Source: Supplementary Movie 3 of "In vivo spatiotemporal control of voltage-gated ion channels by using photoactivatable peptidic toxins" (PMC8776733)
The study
The authors attach a UV-removable chemical group (Nvoc) to a key lysine of venom peptides and test the caged peptides in cell lines, mouse brain slices, mice and zebrafish larvae, before and after illumination.

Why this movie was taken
It is the post-illumination recording of a pair; Movie 2 is the recording before illumination. Wild-type (AB) zebrafish larvae, 120 h post fertilization, were anaesthetized and injected in the pericardium with 1 nL of 50 µM AaHII-R62K-Nvoc, a caged form of a scorpion toxin that acts on voltage-gated sodium channels. Locomotion was tracked for 10 min, 365 nm light was given for 5 min, and after a 30 min period locomotion was recorded again. Single greyscale view in a DanioVision chamber with Ethovision; one larva in a round, bright field. No fluorescent marker is described for this view. No clock or scale bar is visible in the frames supplied; playback speed is not stated, and many frames are repeats.

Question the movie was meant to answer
How does an injected larva behave after 365 nm illumination?

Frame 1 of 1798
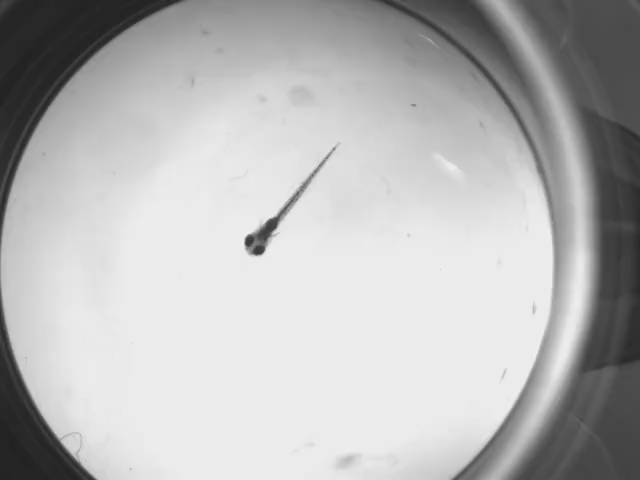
This larva is a five-day-old zebrafish, an age at which swimming is driven by a working circuit. Hindbrain neurons recruit spinal networks, motor neurons fire in alternation on the two sides, and trunk muscle bends the tail in short bouts separated by rests. Voltage-gated sodium channels carry the action potentials in those neurons and in the muscle, and they must inactivate within milliseconds for each spike to end. AaHII, a scorpion alpha-toxin, is known to bind the channel's domain IV voltage sensor and slow that inactivation, so spikes lengthen and cells fire repeatedly. The Nvoc cage on lysine 62 should block this action until 365 nm light removes it. Toxin freed in the pericardium probably spreads through the circulation, reaching peripheral nerve and muscle more readily than the brain.

Here, after illumination and the 30 min wait, the larva's trunk and tail are straight, with no bend or coil. Both pigmented eyes show symmetrically from above, consistent with upright balance, and a pectoral fin stands slightly away from the body. So at this instant the trunk shows no one-sided contraction. A single frame cannot separate a normal rest between bouts from paralysis, rigid muscle or residual anaesthesia; spontaneous movement will be the test.

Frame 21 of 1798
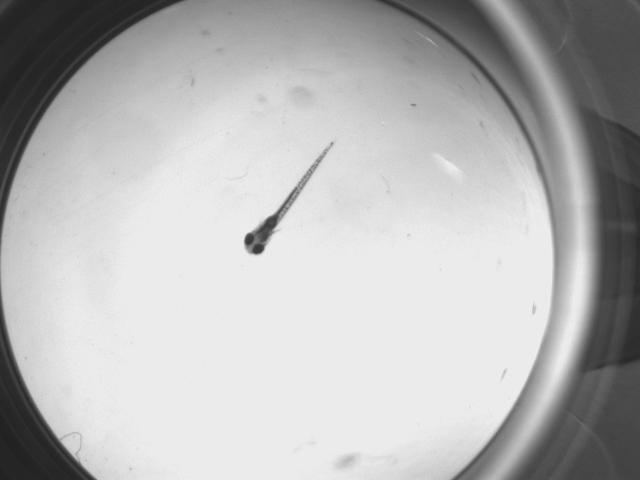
The larva produces no swim bout, but its trunk may twitch once, weakly. Within the first ten or so frames the angle between head and trunk opens by about 6 degrees while the head yaws about 5 degrees, and both relax within a few frames. The first images are coarse, so this small flick is only probable. No travelling wave of bending, strong return stroke or forward travel follows. In larval zebrafish a swim bout needs left and right motor neurons to fire alternately, giving repeated tail beats, and that is missing.

Under the flick the straight body turns slowly, by only one or two degrees over the whole interval, and this turn does not stop. That could be passive pivoting in the water or a pectoral fin adjustment. The pigment rows along the trunk look slightly more to one side, suggesting a slight roll, although the sharper image makes them easier to see.

If the flick is real, a few motor axons and muscle fibres can still fire briefly. Nothing yet shows the strong, repeated contractions that prolonged sodium currents could cause. Rest between bouts, impaired motor output and residual anaesthesia all remain possible.

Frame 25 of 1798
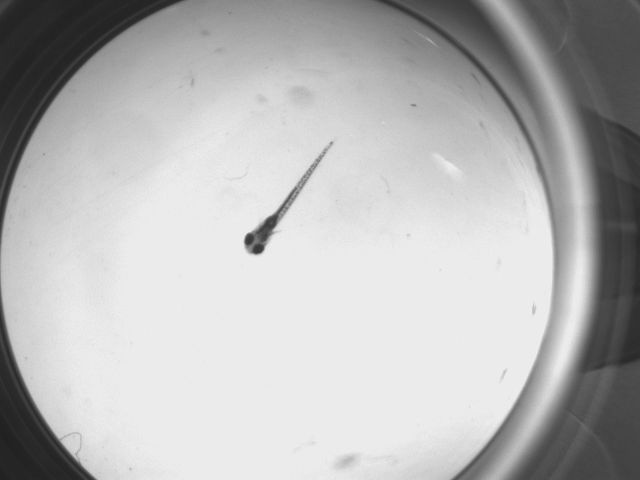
The larva stays at rest: head, eyes and trunk hold their positions, and the tail tip shifts too little to count as a muscle-driven beat. The small tail swing noted earlier has therefore not grown into a swim bout, nor has it been followed by a twitch, coil or roll. One pectoral fin may lie at a slightly different angle, but the difference is close to the limit of what can be resolved and could be slight drift in the water.

This says only that the trunk motor neurons drove no visible bending over these few frames. Healthy five-day larvae also pause between bouts, so the stillness is not yet evidence that uncaged toxin has impaired sodium-channel inactivation.

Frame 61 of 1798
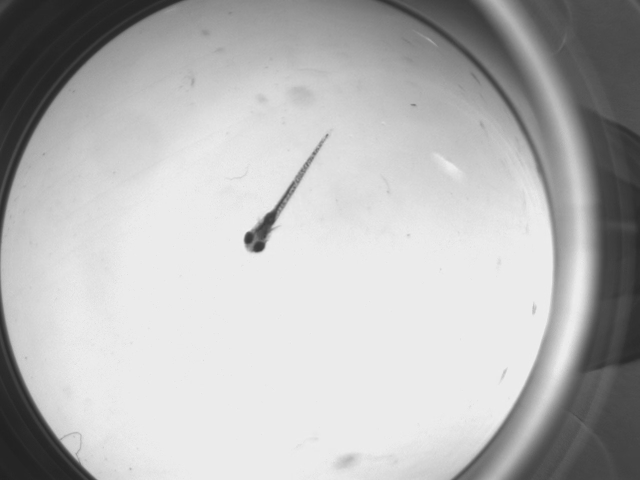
The larva still drives no swim bout. Instead its whole body turns slowly about the head, by roughly three degrees, with the trunk straight throughout. The tail tip creeps the same way in small, even steps, with no fast phase, return stroke or bending wave. A twitch of trunk muscle should begin abruptly and curve the body, so this steady pivot fits passive turning in slow water movement better, perhaps with slight pectoral fin action. It is a separate process from the brief flick seen near the start, which did begin abruptly and did not recur here.

The two eyes remain side by side, so the larva has not rolled onto its flank. The longer stillness is compatible with failed motor output, as prolonged sodium-channel opening could depolarize nerve or muscle until they stop firing. Uncaged toxin remains only one possible cause, because an ordinary pause or lingering anaesthesia would look the same.

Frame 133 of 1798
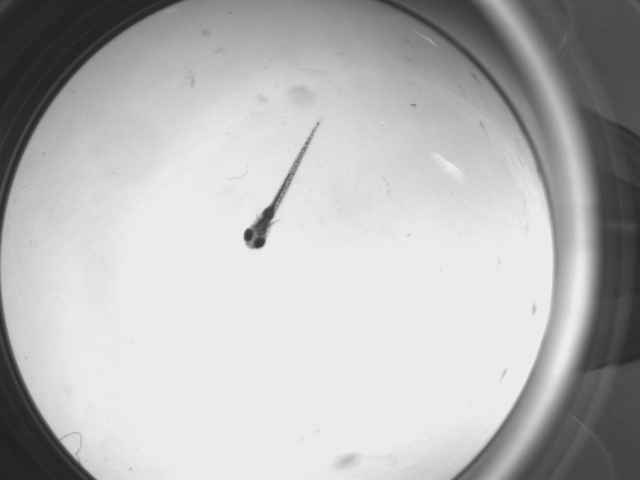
The larva still generates no swim bout, but its trunk twitches weakly once or twice. Midway through the interval the body bends by about 4 degrees toward one side, the larva's right if its back faces the camera, and a few frames later by about 2 to 3 degrees toward the other. Each flick is over within a few frames. These are far too small to push the larva, yet they show that a few motor axons and muscle fibres on each side can still fire.

Between flicks the slow turn continues: the straight body pivots about another five degrees in the same direction, and the head creeps toward the tail by about 3% of body length. Trunk-driven swimming normally pushes a larva forward, so backward creep between flicks reads as passive drift. The pectoral fins stay held out and show no clear stroke, although very small or fast fin movements could be missed.

The eyes remain side by side, so the larva keeps a nearly upright posture. That could reflect either active balance or support from the water or the dish. Complete block of nerve or muscle is now unlikely. Weak, stray firing caused by slowed sodium-channel inactivation is possible but unproven, since ordinary small movements could look the same.

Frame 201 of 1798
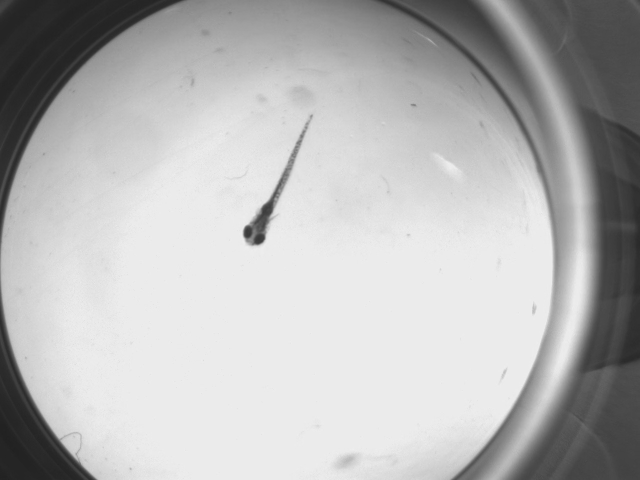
The larva produces no swim bout, but early in the interval its trunk flicks once by about 6 degrees, toward the left if its back faces the camera, with a head yaw of about 3 degrees. The flick ends within a few frames, with no tail-beat sequence after it. Weak trunk movements therefore occur in both directions, as brief firing of small groups of motor units would produce.

Otherwise the slow pivot continues by about another three degrees while the head creeps backward, so passive drift remains the simplest reading for the steady movement. At the end, the mid-trunk may begin to bow very slightly.

The eyes stay side by side and the pectoral fin remains held out, without a clear stroke. Swimming looks suppressed while isolated twitches persist, possibly because uncaged toxin has disturbed the timing of motor firing. In the paper's recording before illumination, an injected larva in the same dish swam repeatedly across it, and in other work larvae recover from tricaine within about 15 minutes (PMC8996001). Residual anaesthesia is therefore a weak explanation. A rest, injection injury or UV effects cannot be excluded.

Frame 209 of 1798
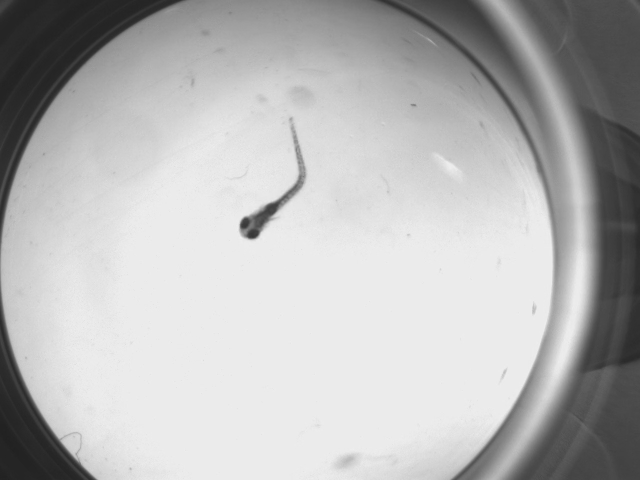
The larva now contracts its trunk muscle hard on one side, its first strong movement. The body goes from nearly straight to a bend of roughly 25–30 degrees, then about 60 degrees, with the inside of the curve on the larva's right if its back faces the camera. Head and tail both swing toward that side, so force generated within the body fits better than the earlier drift. The bend is about ten times larger than the weak flicks before it, so many motor units on one side must fire together.

The bend deepens at nearly the same mid-body site and the tail beyond it stays fairly straight. No opposite bend or forward glide has followed, so this is not yet a normal swim bout. It could be the opening of a turn, or a one-sided spasm. Uncaged toxin could cause a spasm by prolonging sodium currents, making motor axons or muscle fire repeatedly, but that is a guess. What happens next, quick reversal or sustained flexion, will help decide.

The larva can clearly still drive powerful contraction, so neither muscle nor motor axons have failed completely.

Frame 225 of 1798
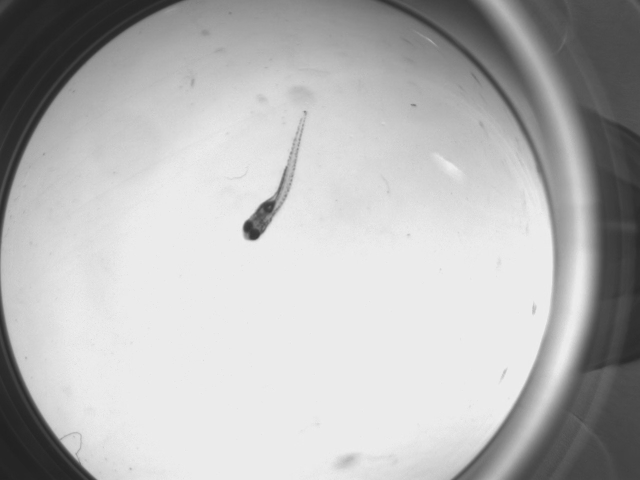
The larva's one-sided contraction peaks and then fades without any counter-stroke. The bend deepens briefly to roughly 80 degrees, drops quickly to about 60, then opens more gradually to about 20 degrees. The tail never crosses to the opposite side and the body does not travel forward, so this is not the left-right alternation of a normal swim bout. Waning motor drive and elastic recoil could explain the straightening. Slow release would fit prolonged firing from impaired sodium-channel inactivation, but with unknown playback speed that is a guess.

As it unbends, the larva also rolls partly onto its flank: the eyes come to overlap, and the swim bladder and trunk pigment stripes come into view. The roll tilts the plane of the bend, so some of the straightening may be apparent. Unbalanced muscle force probably tips the body, and weak postural correction by the vestibular system, tail muscle or fins could let it tip. Whether it rights itself will show how well balance control still works.

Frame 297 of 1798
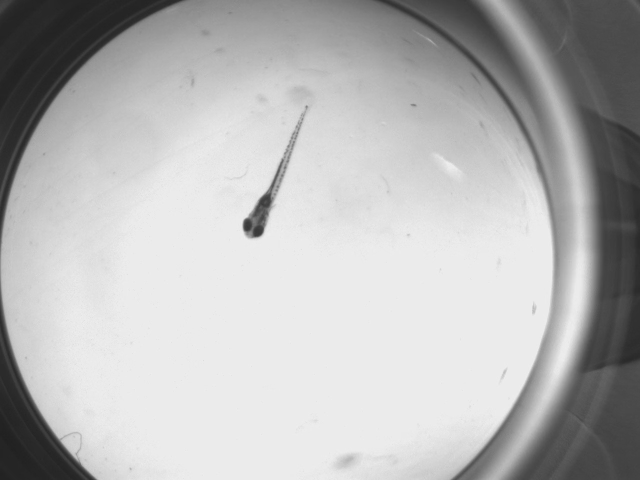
The larva relaxes from its one-sided contraction and begins to right itself. The remaining bend of about 20 degrees opens quickly at first, then tapers, leaving a shallow bend of about 5 degrees toward the same side. The tail makes no counter-stroke, and the head stays almost in place, so the contraction never became a swim bout.

Righting is slower and less than half complete by the end: the overlapping eyes gradually separate and a pectoral fin reappears, but the trunk still shows its pigment stripes from the side. In other work, roll-tilted larvae right themselves without swimming by bending slightly near the swim bladder toward the upper side, which misaligns gravity and buoyancy; the pectoral fins contribute only partly (PMC10006170). The shallow bend left here points toward the flank that faces up, if the back faces the camera, so it could be that reflex. It could also be muscle tone outlasting the contraction, or the body's own curve seen obliquely.

The relaxation argues against a sustained spasm. A brief burst of firing promoted by uncaged toxin remains possible, as does an isolated normal flexion.

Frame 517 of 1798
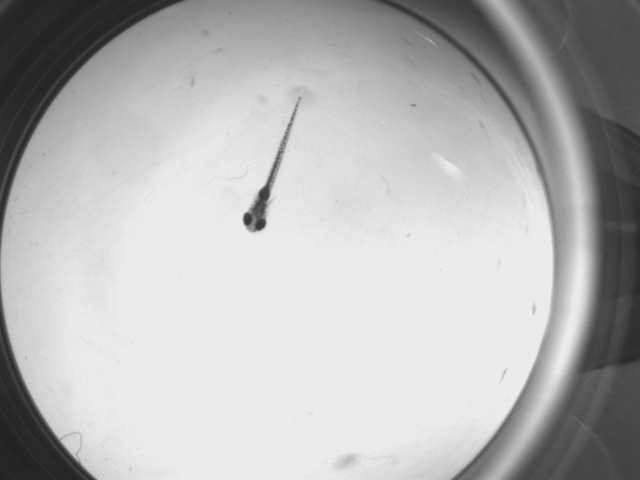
The larva nearly finishes righting itself without a swim bout. The overlapping eyes separate to lie side by side, the swim bladder and trunk pigment return toward the midline, and the shallow bend left after the contraction fades from about 5 to 2 degrees in step with the roll. This fits a low-effort balance reflex: inner-ear otoliths sense tilt, and brainstem neurons recruit slight trunk tone whose bend lets buoyancy turn the body upright (PMC10006170). The match of bend and roll is suggestive only, because a rolled body can also look bent from above. Dish contact could help too.

The trunk is not wholly silent. Partway through, it flicks by about 6 degrees toward the same side as the large contraction, with a small head yaw, and relaxes within a few frames without pushing the larva.

Between these events the body creeps tail-first by about 4% of its length and pivots three to four degrees, as expected of passive drift. Strong flexion has not returned, so motor drive is low but still breaks out in weak, isolated twitches. Whether uncaged toxin causes this remains unproven.

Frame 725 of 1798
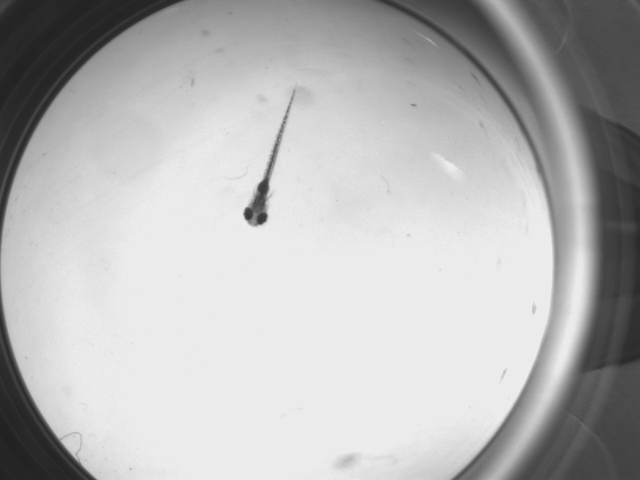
The larva holds a quiet posture and again produces no swim bout. Apart from one tiny flick of about 3 degrees early on, toward the side opposite the large contraction, its trunk stays straight. The body creeps tail-first by about 4% of its length and pivots about three degrees, both evenly. Slow water movement still explains this best, although pectoral fin movements too small to see could contribute. The debris that stays put probably rests on the dish, so it cannot show whether the water is flowing.

The last trace of tilt fades: the trunk pigment looks more even about the midline, and fins now show on both sides of the body. The eyes remain side by side. Vestibular control is probably still working, but support from the dish could also help.

No strong flexion follows, which favours low motor drive with occasional weak twitches over repeated violent spasms. Low drive could reflect uncaged toxin, injection injury or a long rest, and stillness alone cannot separate these.

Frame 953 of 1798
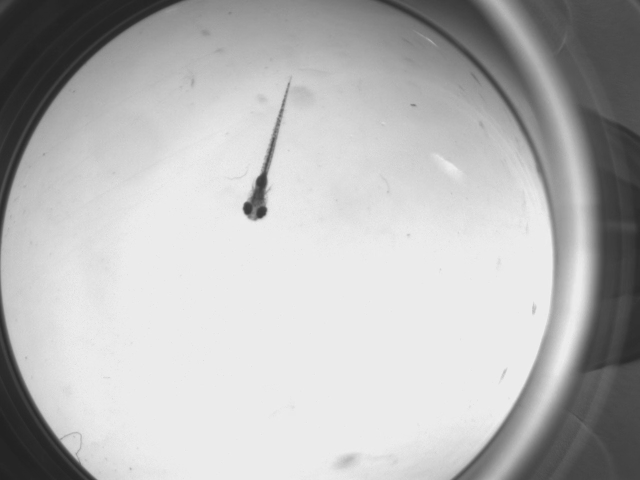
The larva stays at rest and upright, and its trunk motor neurons drive no visible bend, not even a small flick. The straight body slides tail-first by roughly 3–4% of its length and turns about two degrees, at a steady pace with no sudden start. A slender body meets least drag lengthwise, so weak water movement could produce this slide without any muscle work. In the recording before illumination, a resting larva in the same dish drifted at a similar slow pace.

Posture is now stable: the eyes stay side by side and the trunk pigment shows no marked tilt. In other work, larvae pause for only one to two seconds between bouts (PMC6989119). Yet before illumination an injected larva in this dish also rested, with its head at the rim, for about 600 frames between spells of swimming. A pause of this length is therefore not by itself abnormal. The absence of any bout so far, over more than 900 frames, is a stronger sign of suppressed locomotor drive, but does not show whether uncaged toxin or injection injury caused it.

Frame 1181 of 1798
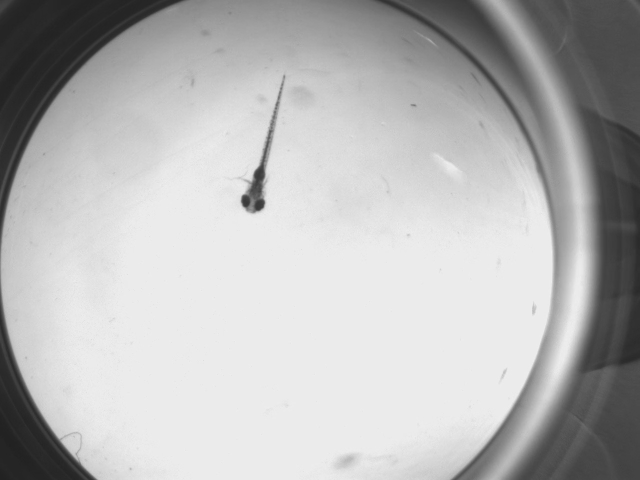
The larva's trunk becomes active again, but only in weak twitches. First a flick of about 3 degrees occurs as one pectoral fin, on its right if its back faces the camera, swings out from the body. Later, near the end, the trunk bends about 12 degrees toward the same side while the head yaws about 8 degrees, then straightens within about ten frames. No opposite stroke or forward travel follows. This is the largest trunk movement since the one strong contraction, and it leaves the larva slightly tilted, as unbalanced one-sided force would.

In larval zebrafish, pectoral fin muscles have their own motor neurons, so the fin's opening probably shows active abduction. The fin reaches a stationary fibre, which makes it look longer by overlap. Contact with the fibre could also have triggered the trunk twitch, but touch usually turns a larva away, and this bend goes toward the fibre, so that is a weak guess.

Between twitches the body slides tail-first by roughly 5% of its length and turns about one degree. Bouts are absent while brief one-sided firing persists. That fits motor units escaping a damped network, or stray firing from slowed sodium-channel inactivation, though the cause remains unproven.

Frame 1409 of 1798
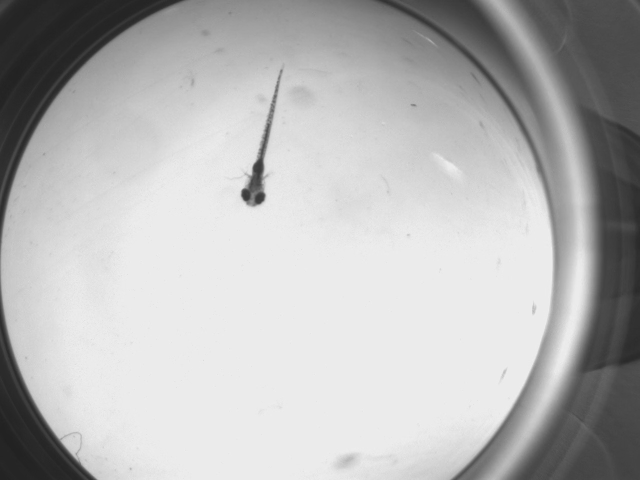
The larva makes another weak trunk twitch, this time toward the opposite side: about midway, the body bends roughly 7 degrees to its left if its back faces the camera, with a head yaw of about 5 degrees, and straightens within a few frames. No swim bout follows. Twitches on either side mean that neither side's motor output is lost, but the two sides are not alternating as they do in swimming.

The slight tilt left by the last twitch fades over the first part of the interval, without a tail beat, so balance control probably persists.

Both pectoral fins stand out from the body, nearly symmetrically, by the end. The fin opposite the fibre has opened too, so fibre contact cannot explain both. Fin position varies on the way, without a clear rhythm, so these are probably small active adjustments, and some fin motor neurons and muscles still work.

The straight body again slides tail-first by about 4% of its length and turns one or two degrees. Drift remains plausible, since the slide kept the same pace before the fins opened. Uncaged toxin could suppress coordinated swimming while leaving isolated trunk and fin output, though injury or low drive could also do so.

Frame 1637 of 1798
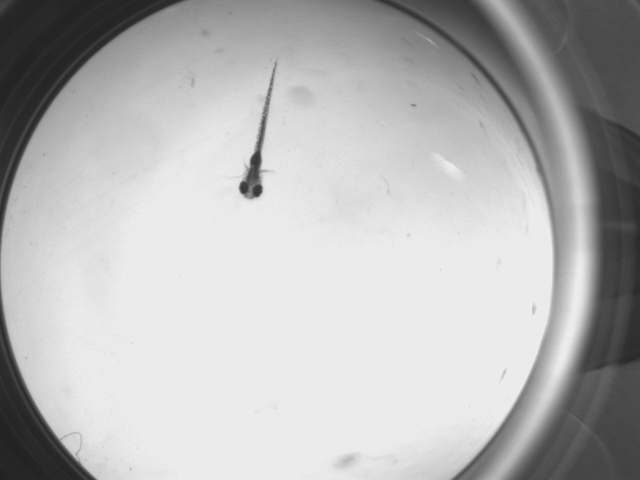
The larva rolls a second time, now toward the other side, and comes upright again at a trunk twitch. Early on, its left pectoral fin, if its back faces the camera, swings forward until it stands almost square to the body, while the trunk flicks about 9 degrees to the right. Over the next 80 or so frames the trunk pigment and gut shift to the opposite side of the midline from the first roll, so the larva is tilting with its left flank up. It also holds a shallow bend of about 6 degrees to the left, toward the upper side. In other work that is the direction of the reflex that corrects a roll (PMC10006170), though oblique view could mimic it.

The tilt ends abruptly when the trunk bends some 10–15 degrees to the right and recoils. A right-sided contraction tipped the larva right-flank-up earlier, so here the same force would push it back toward upright; whether this is a correction or a lucky twitch is unclear.

The left fin stays well out afterwards, and its partner is swept back beside the fibre. The raised left fin may help cause the roll, which is a guess. The body slides tail-first by another 5% of its length without a surge. No swim bout appears: the trunk is far from silent, but its contractions stay isolated.

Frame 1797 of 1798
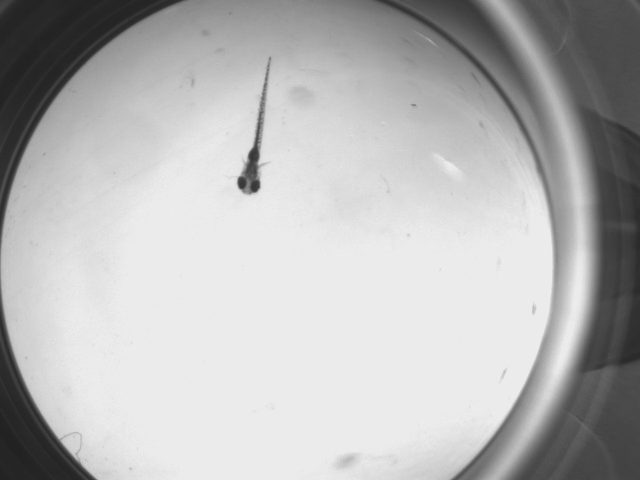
The larva ends the recording without a swim bout, still making weak trunk twitches. Early in the interval the body bends about 7 degrees to its right, if its back faces the camera, and relaxes within a few frames; two later flicks of about 3 degrees follow. The first also tips it slightly, with the right flank up, though the eyes remain side by side. The left pectoral fin folds toward the tail by roughly 20 degrees, about half of it in a step just after the first flick and the rest slowly. Its abductor tone may be fading, or adductors may pull it in with the twitch. The fin's gradual return weakens the idea of toxin-driven tonic firing holding it out.

The body slides tail-first by another 3% of its length and turns about one degree.

Over the whole recording, the larva made one strong one-sided contraction and about a dozen weak flicks, mostly toward the same side, and twice righted itself, yet it never swam. An injected larva in the same dish swam repeatedly before illumination, and rested for about 600 frames without any tail flick. The change fits uncaged AaHII disturbing sodium-channel firing, but a control larva given injection and 365 nm light without active toxin is needed to exclude injury, time or UV.

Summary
In a five-day zebrafish larva, hindbrain and spinal circuits alternate motor-neuron firing on the two sides to bend the trunk. Vestibular circuits, slight trunk bending and the pectoral fins help hold posture. All of these depend on sodium channels that open and inactivate quickly. AaHII is known to slow inactivation (PMC8918821), so light-freed toxin could cause repetitive firing or depolarization block.

After illumination, the larva never swims. From frames 1 to 201 its straight body turned slowly, broken by a few flicks of about 3–6 degrees. From frame 202 it contracted one side of its trunk; the bend peaked at about 80 degrees near frame 211 and fell to about 20 degrees by frame 225, without a counter-stroke. The larva rolled partly onto its flank, was less than half righted by frame 297, and was upright by about frame 600. Weak, isolated twitches continued, the clearest near frames 390 (6 degrees), 1168 (12), 1300 (7, opposite side), 1459 (9), 1552 (10–15) and 1660 (7). It rolled the other way from about frames 1465 to 1546 and came upright at the 1552 twitch. One or both pectoral fins changed angle after frame 1100. Over the whole movie it turned about 30 degrees and moved about 40% of a body length backward, probably mostly by drift.

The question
After 365 nm light, this larva is nearly immobile but not paralysed: it makes one strong one-sided flexion and about a dozen weak twitches, and shows no recognizable swim bout. The movie answers the behavioural question for this larva. Frames between those described were also measured (every third frame), and no forward swimming was found.

In Movie 2, before illumination, an injected larva in what appears to be the same dish swam repeatedly between the rim and the centre. It also rested for about 600 frames, so a long pause alone is not abnormal; the absence of any bout in nearly 1800 frames is. Since it swam then, and larvae usually recover from tricaine within about 15 minutes (PMC8996001), residual anaesthesia is unlikely. Suppressed swimming fits uncaged AaHII disrupting sodium-channel inactivation, but delayed injection injury, time and UV could look similar. The pair has no illuminated larva without active toxin, and the playback speed is unknown.

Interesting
First, the trunk still fires, but in isolated one-sided twitches rather than alternating beats (frames 94 to 1762, mostly toward the larva's right if its back faces the camera). During the long rest in Movie 2 no comparable tail flick was found, so the twitching may be new after illumination. Stray repetitive firing of motor axons, or a damped swimming circuit that starts bouts but cannot sustain them, could explain it. I am confident of the movements but unsure of the cause. High-speed video with paired left and right motor-nerve recordings, in toxin and vehicle larvae given the same light, would separate these.

Second, the larva righted itself after the first roll without a tail beat (frames 240–600), while a shallow bend faded in step with the roll. Known larvae correct a roll with a slight bend toward the upper side (PMC10006170), so this reflex may survive when swimming is suppressed. The larva in Movie 2 also tilted and came level while resting. I am moderately sure of active control, since oblique view can mimic the bend and buoyancy or dish contact could help. Tilting larvae with and without working otoliths, filmed from the front and above, would test it.

Third, pectoral fins changed angle between and during trunk twitches (frames 1100–1797). Fin motor pools may be less affected than trunk swimming circuits. I am only weakly sure, because water or the nearby fibre could move a limp fin. Fin muscle recordings or calcium imaging in fin motor neurons would show whether they fire.

